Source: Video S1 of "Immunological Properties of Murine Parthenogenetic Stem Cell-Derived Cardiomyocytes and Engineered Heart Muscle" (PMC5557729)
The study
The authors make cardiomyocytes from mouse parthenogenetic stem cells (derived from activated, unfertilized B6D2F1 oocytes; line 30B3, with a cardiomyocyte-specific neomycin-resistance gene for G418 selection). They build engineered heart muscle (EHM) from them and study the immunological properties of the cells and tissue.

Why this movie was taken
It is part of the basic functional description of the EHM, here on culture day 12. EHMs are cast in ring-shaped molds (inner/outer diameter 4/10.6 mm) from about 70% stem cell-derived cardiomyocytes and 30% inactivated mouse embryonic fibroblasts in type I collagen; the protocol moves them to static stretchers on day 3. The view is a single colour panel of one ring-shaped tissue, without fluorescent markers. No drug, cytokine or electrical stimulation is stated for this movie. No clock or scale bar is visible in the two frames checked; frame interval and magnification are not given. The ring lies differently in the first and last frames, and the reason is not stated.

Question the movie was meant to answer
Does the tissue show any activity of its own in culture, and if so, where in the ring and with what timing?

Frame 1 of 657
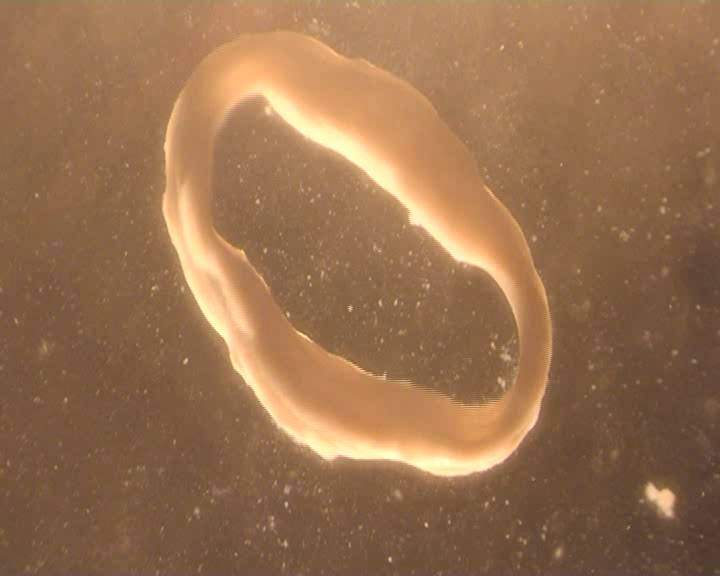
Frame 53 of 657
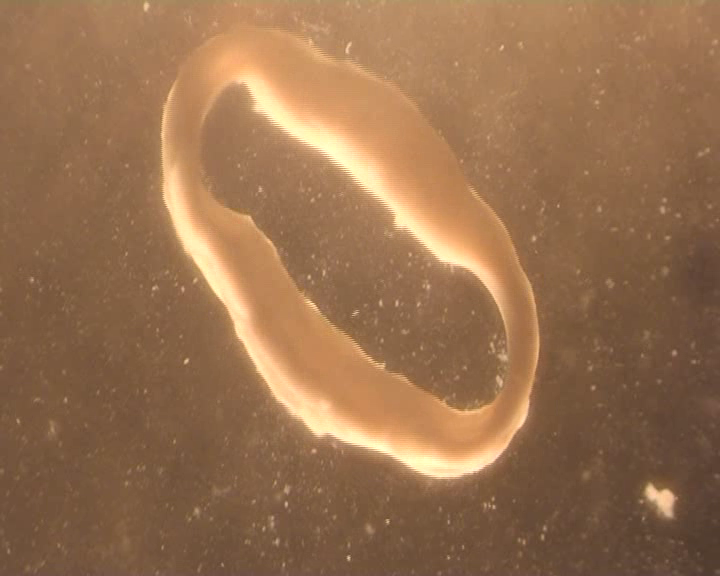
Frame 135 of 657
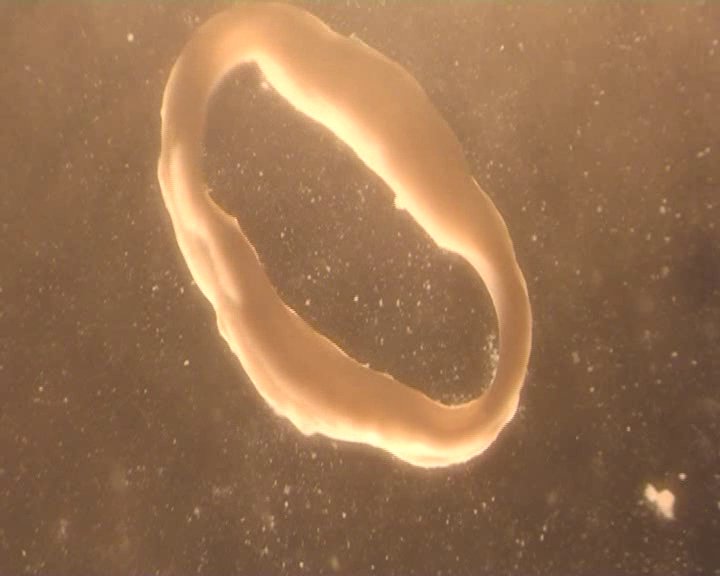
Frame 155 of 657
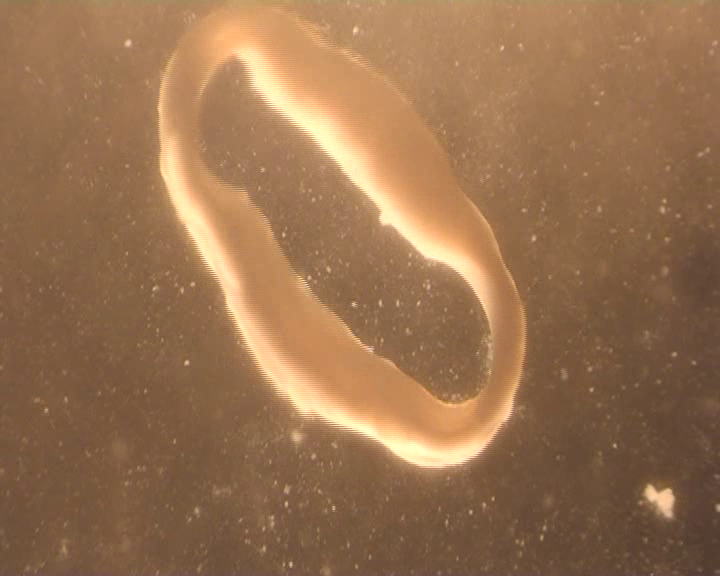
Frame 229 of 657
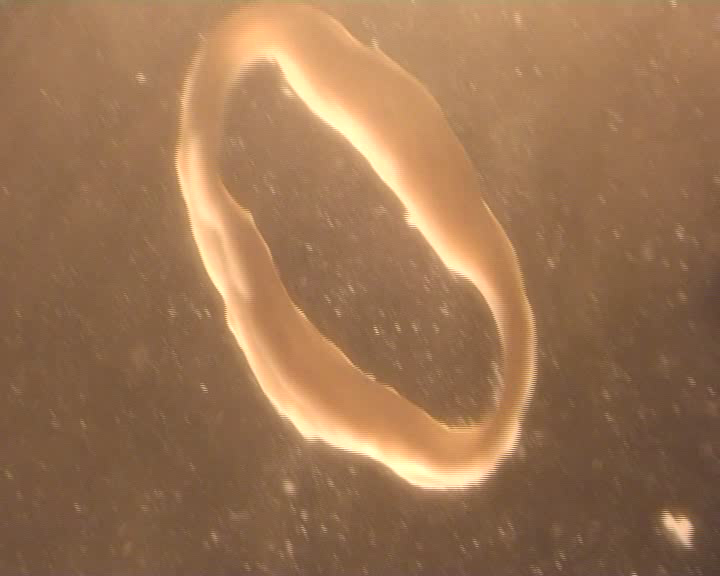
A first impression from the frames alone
Lower arm goes from alternate-beat response, through growing delay and one dropped beat, to one-to-one following. Seen: the tissue beside the slim bend moves about every eight frames from the start. The lower arm makes a full stroke only every second time at first (strong near 13, 29, 45; weak near 3, 19, 35). It then follows each beat from about 68 to 109 with a slowly growing lag, barely joins near 115, and is prompt again from about 123. Established: 2:1 and Wenckebach-type patterns arise where tissue has not recovered when the next wave arrives. Inference: one engineered ring passes spontaneously through a sequence of conduction ratios. Mechanical or calcium alternans could explain the early part, but explains the growing delay and isolated drop less easily.

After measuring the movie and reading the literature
Part of a heart-muscle ring misses some beats
In one lab-grown ring of mouse heart muscle beating by itself, one side first answers only every second beat, then answers later and later until it misses one, and finally follows every beat, a motion pattern much like a type of heart block seen in patients.

Two things could not be tested: whether the delay is electrical, since there is no voltage signal, and whether another ring does the same. What follows is motion in one ring.

Heart muscle passes each beat from cell to cell. Tissue that has not recovered answers late or not at all. In the classic Wenckebach pattern the delay grows until a beat is dropped, then conduction is prompt again.

I separated the interlaced fields and followed both arms. The upper arm, beside the slim bend, beat 29 times in frames 1-225, about every eight frames. The lower arm made a full stroke (14.7-22.6 pixels) on 24 of these and failed on 5 (at most 4.6 pixels). It answers every second beat at first. Then come one prompt beat, one late beat and a miss near frame 59. Next are six answered beats with delays of 0.13, 0.35, 0.62, 0.63, 1.07 and 1.33 frames, a miss near 115, and a prompt return at 122. The following strokes show no miss to the end, though frames 481-610 are noisy.

Onset delay still grows when the passive motion of failed beats is subtracted, at three points of three. Edge detection gives the same misses, but less growth: clear on two lines, slight on the third. Relaxation timing shows no growing delay, which counts against a simple shift of the whole stroke. Frame sampling cannot explain the result, because beats at nearly the same sampling phase differ by more than one frame.

Is the lower arm only dragged? The distance from lower arm to bend shortens 2.5-3.8% on 10 of 10 answered beats and at most 1.2% on 4 of 4 measured failed ones, while an upper-arm piece shortens 5-7% on 14 of 14. Inner-edge distances were uninformative.

Conduction block of Wenckebach type fits best, at about 80%. Alternans would not easily give growing onset delay at full stroke. Two weakly coupled pacemakers are the strongest rival: a free lower clock should have fired during the miss near 115, but an entrained one is not excluded. The place of block, direction of travel and reason for recovery are unknown. The upper arm did not slow, so slowing did not bring recovery.

The paper says only that the tissue beats spontaneously, and Figure 3 shows force and stains. The nearest paper opened describes spontaneous re-entry in human engineered rings. Dropped-beat patterns are classical. I found no report of this sequence in such a ring, in a limited search. It is a real, well-measured motion pattern and a new case of a known kind.

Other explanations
1. Two pacemaker regions, weakly coupled (about 12%). From 67 to 107 the lower arm runs slightly slower than the upper arm, as this predicts. A free lower clock should have fired near 116-117, but it only moved 4.6 px and restarted in step at 122, a pause shorter than two cycles. An entrained oscillator is not excluded by motion.

2. Mechanical or calcium alternans in the lower arm (about 5%). Could give the alternation at frames 3-45. Does not easily give growing onset lag at full amplitude, isolated misses or two separate size groups. The non-growing relaxation lag leaves some room for altered contraction dynamics.

3. Passive motion only (about 2%). Explains the 4 px movement on failed beats, not the reduced shortening. The upper arm's own change in stroke (15 versus 18-21 px) follows whether and when the lower arm joins, and is probably passive.

4. Video artefact: interlacing, two-frame sampling, compression or stage drift (about 1%). Against: checks.

5. One wave circling the whole ring: disfavoured, because the upper arm keeps its rhythm on all 5 failed beats.

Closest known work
PMC6946709 (opened, passages), nearest: collagen ring-shaped engineered heart tissue from human cells, optically mapped, with spontaneous activation and spontaneous re-entry in most atrial rings. Same: a self-beating ring with a spontaneous conduction disturbance. Differs: human cells, re-entry; the passages returned do not report a 2:1 to Wenckebach to 1:1 sequence.

PMC3123623 (opened, passages): fibroblasts between heart cells slow conduction. A possible cause here (about 30% fibroblasts), untested; the passages show delay, not dropped beats.

PMC12900431 (opened, passages): 2:1 and other locking ratios between sinus and ectopic pacemakers in a patient-based model, with stimulated human heart-cell spheroids. Relevant to the two-pacemaker rival; not block within one engineered tissue.

PMC11604727 (not opened, opening lines): group beating shown in isolated frog heart in 1873, later named after Wenckebach; the pattern is classical.

What is left as new: this sequence by motion in one mouse stem cell-derived ring. Searches found no direct match but cover only titles and abstracts of open papers.

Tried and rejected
Arm thickening was too small to separate beats. Several tracked distances jumped on large strokes (outer notch from about frame 43, others later) and were discarded from then; three inner-edge distances showed no consistent shortening. Half-relaxation time gave no growing lag. A bootstrap of timing error was planned but not run. Site of block and direction of the wave were not resolved. The two kidney movies gave no usable regional beat signal; the 12-frame pulse in the first looks like compression. Stage motion at frames 229-241 prevents continuous tracking there.

